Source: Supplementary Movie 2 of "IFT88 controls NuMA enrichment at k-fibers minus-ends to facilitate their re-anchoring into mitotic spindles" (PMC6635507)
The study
The authors use laser ablation of microtubules in dividing cultured cells to cut kinetochore fibres (k-fibres, the microtubule bundles attached to chromosomes), and test what the intraflagellar transport protein IFT88 does in mitotic spindles.

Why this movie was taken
It compares cut k-fibres in two living LLC-PK1 cells (pig kidney line) stably expressing GFP-α-tubulin (green, microtubules). DNA is stained with live Hoechst (shown red), so that fibres attached to chromosomes can be found. Left panel: control siRNA; right panel: IFT88 siRNA (IFT88 depleted). Spindles were made monopolar with the kinesin-5 inhibitor STLC. One k-fibre per cell is cut. Spinning-disk confocal; the methods give three images 1 s apart before ablation (frames labelled "Pre-ablation"), then one every 3 s for 2 min, with about 1 s between the end of ablation and the first image after it. No clock or scale bar is visible in the two frames seen; whether the movie is a single plane or a projection is not certain.

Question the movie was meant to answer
After a k-fibre is cut, what happens to the chromosome-attached piece over time, and does this differ between the control and IFT88-depleted cells?

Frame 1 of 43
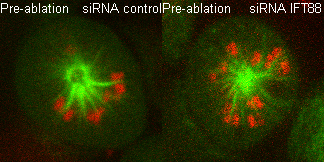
Both cells are held in mitosis with monopolar spindles. STLC blocks kinesin-5, which normally slides antiparallel microtubules apart to separate the spindle poles, so GFP-α-tubulin marks a single radial array in each cell, with Hoechst-stained chromosomes at its periphery. K-fibres link kinetochores, where their plus ends sit, to the pole, where most minus ends are gathered. In other mammalian cells, cutting a k-fibre creates new minus ends on the chromosome-side piece; these recruit NuMA and dynein, which pull the piece poleward along neighbouring microtubules. IFT88 has been linked to dynein-driven microtubule transport in mitosis, so the cut tests whether that recapture needs it.

Neither cell has been cut yet. In the control cell, thick k-fibres fan mostly to one side of the pole, and one especially distinct bundle reaches a pair of chromosome masses. The pole includes a ring of tubulin around a dimmer centre, perhaps microtubules surrounding a centrosome, though this view cannot settle it. The IFT88-depleted cell has a compact focus with chromosomes spread around more of it, and its k-fibres look thinner and fainter, the clearest running to a chromosome cluster. Focal plane, labelling level or cell-to-cell variation could explain these differences, so they cannot yet be assigned to IFT88 loss.

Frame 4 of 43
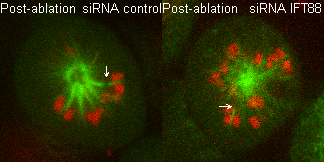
The laser has now severed one k-fibre in each cell, leaving a short chromosome-attached piece cut off from the pole. In both cells the target is the distinct bundle noted earlier, and it held steady until the cut. In the control, a narrow gap separates a long pole-side stump from a fainter stub between the paired chromosome masses. In the IFT88-depleted cell, a stub remains among the clustered chromosomes, but most of the fibre between it and the aster is no longer visible.

Each stub should now expose new minus ends toward the pole, while its plus ends stay at the kinetochore. The pole-side stump has new plus ends, which typically shrink quickly. That may contribute to the wider gap after IFT88 depletion, but cut size, bleaching or a focus shift could too, since the aster also looks dimmer. Neither stub's chromosomes have clearly moved, so recapture cannot be judged yet; bleaching alone is not excluded either.

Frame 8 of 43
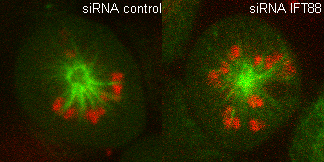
The two cells are beginning to diverge: the control stub is regaining a faint microtubule link to the pole, while the stub in the IFT88-depleted cell remains isolated. In the control, weak tubulin signal spans the cut by about 13 s, but the cut site is still only about 60% as distinct as the fibre on either side, so the bridge is partial. The paired chromosomes have barely moved, so the first step is reconnection rather than visible poleward transport. Dynein and NuMA at the new minus ends have probably engaged neighbouring microtubules, although microtubules growing out from the pole side could also bridge so short a gap. The control's pole-side stump also thins, losing about 40% of its contrast without a clear retreat of its tip. Shrinkage of some of its microtubules from their new plus ends would do this, as would a tilt out of focus.

In the IFT88-depleted cell, the stub keeps roughly its length, angle and place among its chromosomes, with no distinct fibre joining it to the aster. Its kinetochore attachment apparently survives. Weaker recapture would fit, but this cell's wider initial gap and sparser nearby microtubules could also delay it.

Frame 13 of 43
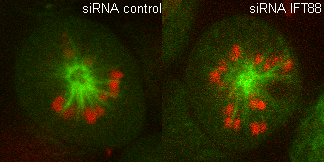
The cut fibre in the IFT88-depleted cell is now lengthening from its free end. Over about 15 s, mostly in the later images, its tubulin signal extends toward the pole while its chromosomes stay nearly in place, though no clear link to the aster has formed. Growth at the kinetochore-held plus ends could push the cut minus ends poleward; other mammalian k-fibres regrow after cutting even when dynein is inhibited, only more slowly (PMC10348741). Tilting into focus or new microtubules growing along the stub could look similar. The fibre therefore probably still has a working kinetochore attachment, and any effect of IFT88 loss would more likely lie in transport or capture.

In the control, the paired chromosome nearer the other k-fibres shifts toward the pole by somewhat less than a tenth of its pole distance, consistent with early pulling on a reconnected fibre, while its partner hardly moves. The fibre between them has become fainter on both sides of the cut, perhaps by leaving focus. Its cut site stands out less mainly because the rest has dimmed, so neither a firmer link nor poleward transport is established.

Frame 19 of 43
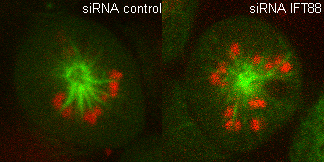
The control cell strengthens its repaired fibre while the fibre's chromosomes nearly rest. Over about 18 s the fibre between the pair becomes distinct again and reaches the aster, with a shallow dip still marking the cut, so its earlier fading was probably a focus change rather than lost attachment. The pair itself shifts inward only marginally. Chromosomes on uncut fibres at the opposite flank move toward the pole by about a tenth of their distance over the same time, while the nearest uncut group does not. Movement here is therefore not selective for the cut fibre, and ordinary oscillation on a monopolar spindle explains it as well as a dynein pull would.

In the IFT88-depleted cell, the cut fibre's free end advances a little farther in the first 9 s or so and then stalls near the aster's diffuse edge, without a stable, distinct link. In all it has come roughly one chromosome width closer to the pole since the cut. Its chromosomes show no poleward shift and edge slightly outward, so the free end has approached by fibre growth rather than by dragging the chromosomes in. Inefficient dynein engagement without IFT88 could explain the stall, but faint microtubules could be missed in this noisier aster.

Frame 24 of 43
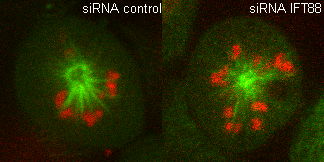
Both cells' chromosomes move in this interval, but in opposite directions: the control's pair shifts inward, while those beside the cut fibre in the IFT88-depleted cell shift outward. In the control, both members of the pair move poleward over about 15 s, each by a small fraction of its pole distance, and their fibre, though dimmer again, now shows almost no dip at the old cut. Chromosomes on uncut fibres at the opposite flank also drift inward, while a third group on uncut fibres drifts outward. A pull on the recaptured fibre is possible, but ordinary chromosome oscillation on a monopolar spindle, or focus drift, could produce the same movement.

In the IFT88-depleted cell, the cut fibre keeps nearly the same length and angle, its free end at the aster's edge with at most a faint, unstable link. The chromosomes at its outer end creep away from the pole, bringing their outward displacement since the cut to about 12% of their pole distance. Elsewhere, this aster's uncut microtubule bundle stands out clearly toward another chromosome group. The depleted cell therefore still maintains long microtubules, which fits a local failure to engage or pull the new minus ends, probably involving dynein, though one cell cannot prove it.

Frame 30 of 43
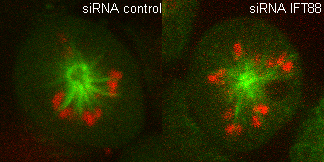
The IFT88-depleted cell's cut fibre comes closest to the aster here, though its chromosomes keep moving away. Over about 18 s the fibre becomes somewhat brighter, and faint signal just beyond its free end narrows the gap that had persisted without clearly closing it. Faint aster microtubules may have begun to overlap or bundle with it, though fibre growth or a tilt into focus could look the same. The outer pair shifts farther outward, and one member and the chromosome beside the fibre fade, probably leaving focus. The visible fibre now ends well short of the outer pair, so its kinetochore end may be tilting out of the plane too. Contact, if real, is delayed in this cell and pulls no chromosome inward, which would fit weak dynein engagement.

In the control, the cut fibre brightens and for the first time is as distinct across the old cut as on either side, so its link to the aster is now firm. Even so, its chromosome pair slips slightly back from the pole, and chromosomes on the opposite flank edge outward too. Matching swings on cut and uncut fibres point to oscillation or drift, so reconnection is the firmer difference between these two cells.

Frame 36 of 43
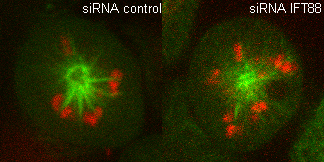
The IFT88-depleted cell does not consolidate its near-contact, and its cut fibre remains poorly connected roughly 100 s after the cut. The free end stays near the aster's diffuse edge with a dim stretch between them. The fibre itself keeps its length and angle and is at its most distinct since the cut, so it is not falling apart for lack of a pole. The chromosome beside it brightens again, which supports a temporary loss of focus, and reappears slightly farther from the pole. None of its chromosomes makes a clear poleward move. The kinetochore attachment probably persists, although the fibre's outer end still fades short of the outer chromosome. Uncut bundles still reach another chromosome group, so the defect looks local to capturing and pulling the new minus ends, probably through weak dynein engagement.

In the control, the repaired fibre gains tubulin signal along its whole length and shows no dip at the old cut. Microtubules are probably being added to the bundle, though better focus could contribute. Its paired chromosomes hold nearly still, so the link grows stronger without visible transport, perhaps because the short gap left little distance to recover.

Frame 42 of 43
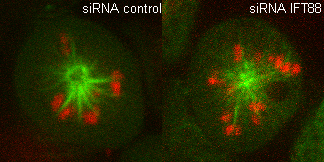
The IFT88-depleted cell ends the observation period, nearly 2 min after the cut, with its cut fibre neither pulled in nor clearly joined to the pole. The fibre becomes traceable over more of its length, but all of the gain lies at its chromosome end; its free end has not advanced, and the stretch between it and the aster stays dim. Tilting into focus explains this as well as plus-end growth would, and the visible fibre still stops short of the outer chromosome. Its chromosomes barely move, while a group on an uncut bundle spreads slightly outward, so chromosomes elsewhere in this cell remain mobile.

In the control, the repaired fibre stays continuous with the pole and becomes much more distinct on its pole side, approaching its strength before the cut. Its chromosome pair nevertheless slips slightly outward, so a stronger link does not bring a net pull.

Together, these two cells show prompt, strengthening reconnection in the control and no clear reconnection after IFT88 depletion, with no sustained chromosome transport in either. This fits IFT88 helping dynein capture new minus ends, but dynein is not visible here, and the wider initial gap after depletion remains an alternative.

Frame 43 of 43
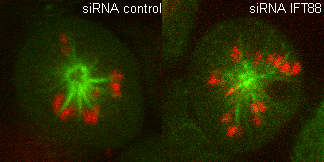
Neither cell changes its state in the last 3 s, so the movie ends with the control fibre rejoined to the pole and the IFT88-depleted fibre not visibly pulled in. In the depleted cell, the cut fibre and its outer chromosome shift slightly sideways together, while the free end stays at the aster's edge. If real, this joint movement fits a kinetochore that still holds its fibre, but it is close to the frame-to-frame jitter. Tubulin between the free end and the aster is diffuse, so the last image shows no clear contact, and the fibre's outer end fades just short of the chromosome.

The control's fibre and chromosome pair hold position. The main contrast therefore remains reconnection, stable in the control and unresolved after IFT88 depletion. Linking this to IFT88 and dynein needs more cells and matched cuts.

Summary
STLC holds both cells as monopolar asters, with k-fibres linking chromosomes to one pole. Taking the first post-cut image as about 1 s, the laser severs one k-fibre per cell. Chromosome-attached stubs remain, presumably with new minus ends facing the pole.

In the control, a faint, partial bridge spans the gap by about 13 s. A dip at the cut persists until about 60–70 s, and the fibre then strengthens to the end. Its chromosomes move poleward until about 60 s, one by a fifth of its pole distance and its partner by less than a tenth, then largely slip back. Chromosomes on uncut fibres swing similarly, so this is not clear transport.

In the IFT88-depleted cell, the stub is isolated at 13 s. Its free end then advances roughly one chromosome width, stalls near the aster's edge by about 40 s, and never clearly joins it through 118 s. The neighbouring chromosomes creep outward by about a fifth of their pole distance, mostly by 80–100 s.

In other mammalian cells, NuMA lets dynein pull such minus ends poleward; without NuMA they stay detached (PMC5706958). Weak capture without IFT88 would fit, but neither protein is visible here.

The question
The movie answers this partly. The control's chromosome-attached piece begins to rejoin the pole within seconds (frames 4–8), is evenly bridged by frames 27–30 and stays joined (frames 36 and 43), with little net poleward movement. The IFT88-depleted piece survives and its free end grows toward the pole (frames 8–16), but it gains no clear, stable link; it comes nearest around frame 30 and is unresolved at frame 43. The cells therefore differ in reconnection, and the depleted cell's chromosomes beside the cut fibre end farther from the pole.

This does not establish that IFT88 caused the difference. Each condition has one cell, the initial gap was wider after depletion, and focus or noise could hide faint microtubules. In another IFT88-depleted cell from the study (Supplementary Movie 3), the cut bundle does look continuous again later, so depletion need not abolish reconnection. The movie cannot show whether dynein is involved.

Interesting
1. After IFT88 depletion, the cut fibre's free end approaches the pole while the chromosomes at its other end move outward (frames 8, 24 and 43). Kinetochore plus ends may be polymerising; cut k-fibres elsewhere regrow even with dynein inhibited (PMC10348741). I am fairly sure of both movements, but not of their cause: one uncut group also moves outward, and the fibre's outer end fades short of the chromosome, so it may tilt out of focus. Photobleached marks on the stub would locate growth, and depleting the chromokinesin Kid would test polar ejection.

2. The control pole keeps a tubulin ring around a dim centre, while the depleted pole is more compact, with only a hint of a hollow (frames 1, 24 and 43). Supplementary Movie 3 shows the same contrast in two other cells. IFT88 might affect pole organisation, but focal plane and spindle tilt could explain it, so my confidence is low. Z-stacks with centrin and pericentrin across many cells would test this.

3. In the control, chromosomes on the sparsely occupied flank lie slightly farther out by the end, near a fibre that comes into view early (frames 8, 24 and 43). They may be gaining attachment or oscillating. I have low confidence, since the shift is small and focus could contribute. Three-dimensional kinetochore tracking in uncut cells would tell.

